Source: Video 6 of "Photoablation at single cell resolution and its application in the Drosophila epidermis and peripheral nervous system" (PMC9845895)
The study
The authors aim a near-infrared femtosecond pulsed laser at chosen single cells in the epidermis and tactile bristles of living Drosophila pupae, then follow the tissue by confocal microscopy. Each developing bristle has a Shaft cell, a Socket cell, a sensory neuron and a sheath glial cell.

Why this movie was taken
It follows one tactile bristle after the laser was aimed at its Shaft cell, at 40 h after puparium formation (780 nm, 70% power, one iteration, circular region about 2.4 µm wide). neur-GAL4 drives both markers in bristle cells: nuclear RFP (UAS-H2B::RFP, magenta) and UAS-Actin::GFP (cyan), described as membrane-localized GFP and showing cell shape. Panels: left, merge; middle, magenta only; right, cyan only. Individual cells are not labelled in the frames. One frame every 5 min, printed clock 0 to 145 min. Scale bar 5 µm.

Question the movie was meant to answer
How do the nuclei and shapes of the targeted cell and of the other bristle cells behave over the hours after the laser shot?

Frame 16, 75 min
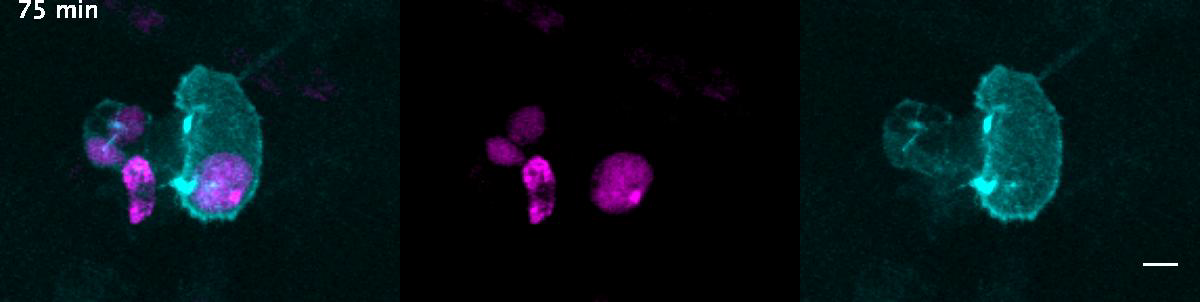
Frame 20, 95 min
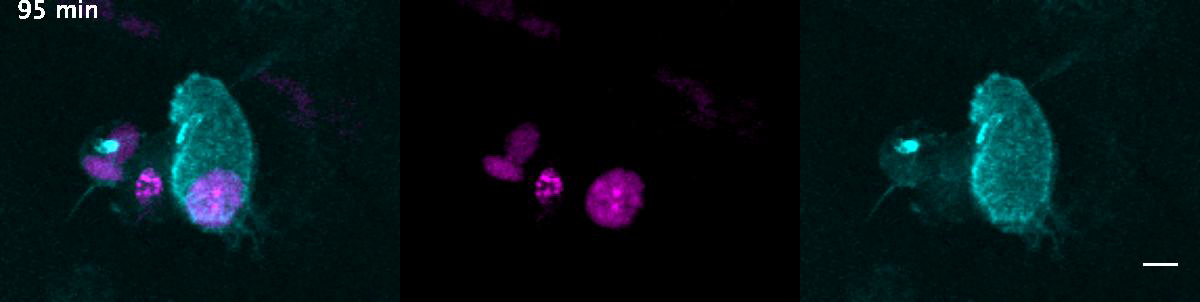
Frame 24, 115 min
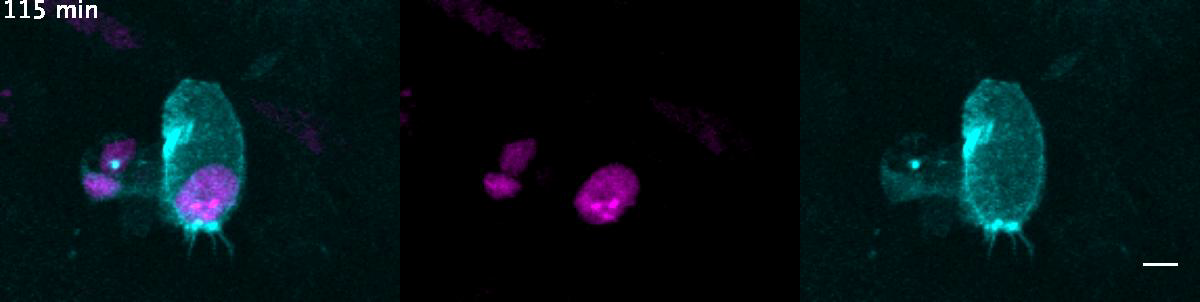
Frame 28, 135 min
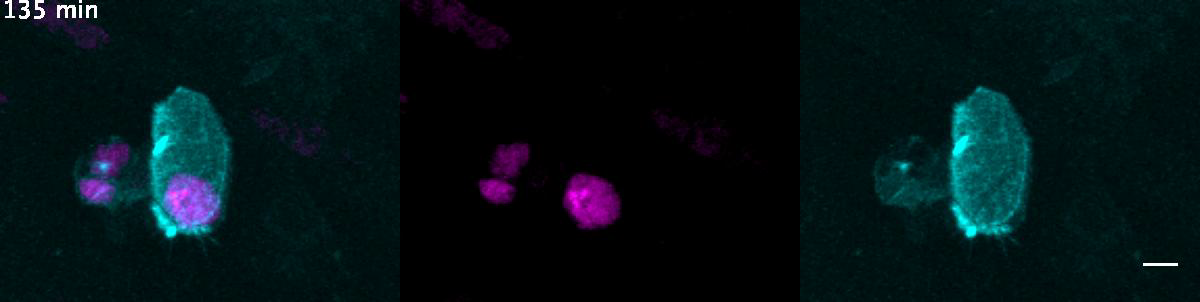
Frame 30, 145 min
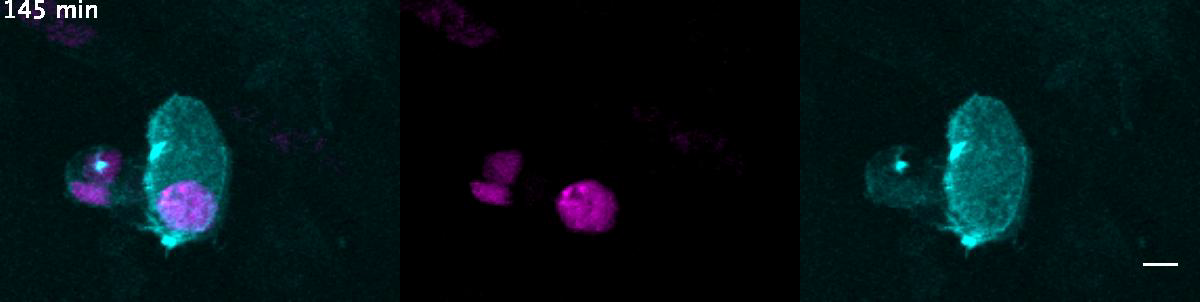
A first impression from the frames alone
Actin patch and nuclear position alternate frame by frame. Spiky patches are present at 115, 125, 135 and 145 min and absent at 120, 130 and 140. When absent, the nucleus overhangs the sharp cortex; when present, it sits nearer the base. The neighbours do not follow. An alternating pattern at the sampling limit may be aliased from a faster cycle of contraction, probing, or rocking of this cell, perhaps driven by muscle or body pulsing.

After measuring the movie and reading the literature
Actin bursts and nuclear jumps in socket cell
In one developing fly bristle whose shaft cell had been shot with a laser, the surviving socket cell repeatedly formed a bright actin patch in its rear half, and in all 10 testable patch frames its nucleus was shifted towards the bristle base compared with the frames just before and after.

What could not be tested comes first: there is no myosin marker, no z-stack, no faster sampling of this cell and no unshot bristle filmed for actin. Everything below comes from one cell in one movie, and mechanism is inference.

After the shaft cell of a pupal bristle was shot, its sister, the socket cell, lived on. The first reader saw a spiky actin patch at its rear pole and its nuclear position alternate frame by frame in the last half hour. That is real: patch, dim rim and nucleus-to-tip distance all alternate over frames 23-30, and the overhanging nucleus fills the rim when the patch is absent. Its own statistical support is modest (p = 0.024, window chosen after looking).

The stronger fact is that the coupling runs through the whole movie. In 10 of 10 testable patch frames the nucleus was nearer the base than in the frames around it, against 4 of 17 patch-free frames, by small amounts. The correlation is -0.81 (permutation p = 0.0002), and holds before the reader's window.

Several measurements limit this. The patch was at the rear pole in 7 of 10 measured frames; otherwise it was on a flank or over the nucleus. Sideways, the nucleus moved away from the patch in only 5 of 8 cases. The tip and outline did not retract with the patch; they extended. A direct push by contraction is therefore not supported. The neighbours do respond: neuron and sheath nuclei moved the opposite way in 9 of 10 patch frames. Late in the movie background nuclei and neighbour brightness also covary, which leaves room for rocking or focus.

Two technical matters were cleared. One magenta frame is duplicated, but the two colours are in step. The images are maximum projections, so passage through one section is not the answer, though z-clipping remains possible.

I favour a cell-based, recurring actin assembly coupled to nuclear movement (about 55%), over rocking of the organ (30%) and stack drift (12%). Aliasing is open; patches in Video 5 look unchanged over 10 s and exist before the shot (by eye).

The paper calls the other bristle cells unaffected and does not mention pulses. Actin and myosin pulses are known in fly follicle cells, so this is a new case of a known kind; what remains new is the cell type and the nuclear coupling.

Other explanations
1. Rocking or tilting of the organ by body or muscle movement, re-projecting a standing basal actin structure and the nucleus (30%). For: counter-phase motion of neuron/sheath nuclei; late covariation of background nuclei (r = 0.71, n = 7); the nucleus keeps its direction whatever the side of the patch. Against: upper socket cell and background nuclei do not follow over the whole movie; patch brightness changes strongly despite maximum projection.

2. Stack drift or z-range clipping the rear pole (12%). For: body and nuclear brightness covary with the patch, and neuron/sheath brightness does so in the last 7 frames (0.86, range 78-83 grey levels); slice number not given. Against: no such covariation over the whole movie (0.16, p = 0.44).

3. Channel slippage or duplicated frames (under 3%): one duplicate is real but the channels are in step.

4. Filopodial probing without contraction: not separable; the tip extending in patch frames favours it over retraction. Spikes also occur in patch-free frames.

5. Damage response versus normal development: not separable; bright patches existed before the shot in Video 5.

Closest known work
Nearest opened: PMC4759631 (keyword passages): periodic basal actin and myosin oscillations with contraction in fly ovarian follicle cells. Same: repeated F-actin pulses in a fly epithelial cell. Differs: tissue, a basal array, and no rear patch or nuclear shift in the passages read. What is left as new: the socket cell, and the coupling of each patch to a nuclear shift.

PMC11378911 (passages): excitable Rho with delayed myosin in retractions of cultured endothelial cells; cultured cells, no nuclear cycle in the passages.

PMC2409322 (passages): live abdominal bristle development; dilations beside the neuronal nucleus that come and go, searching axonal filopodia; neuron, not socket cell.

PMC10104782 (passages, same group): F-Cell protrusions around the socket at 58-68 h; different cell and stage.

PMC7004564 (passages): socket/shaft rotation in wing-margin bristles; no pulsing in passages read.

PMC6658619 and PMC11001887 (abstract openings only): nuclear actomyosin tether in dying leg cells; basal actomyosin pulses with ruffles in follicle cells.

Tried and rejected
First segmentation picked the wrong nucleus in several frames; replaced by tracking. Texture correlation between channels was uninformative and whole-window registration inconclusive; neuron/sheath motion settled the lag. Patch-nucleus lag correlations alternate in sign and cannot fix phase. Background registration is poor in two steps (r = 0.07, 0.46). The 10 s test on Video 5 did not run because the script failed. An earlier wording, that the pulse empties the bulge and pushes the nucleus, is withdrawn: sideways shifts (5 of 8) and tip position do not support it.

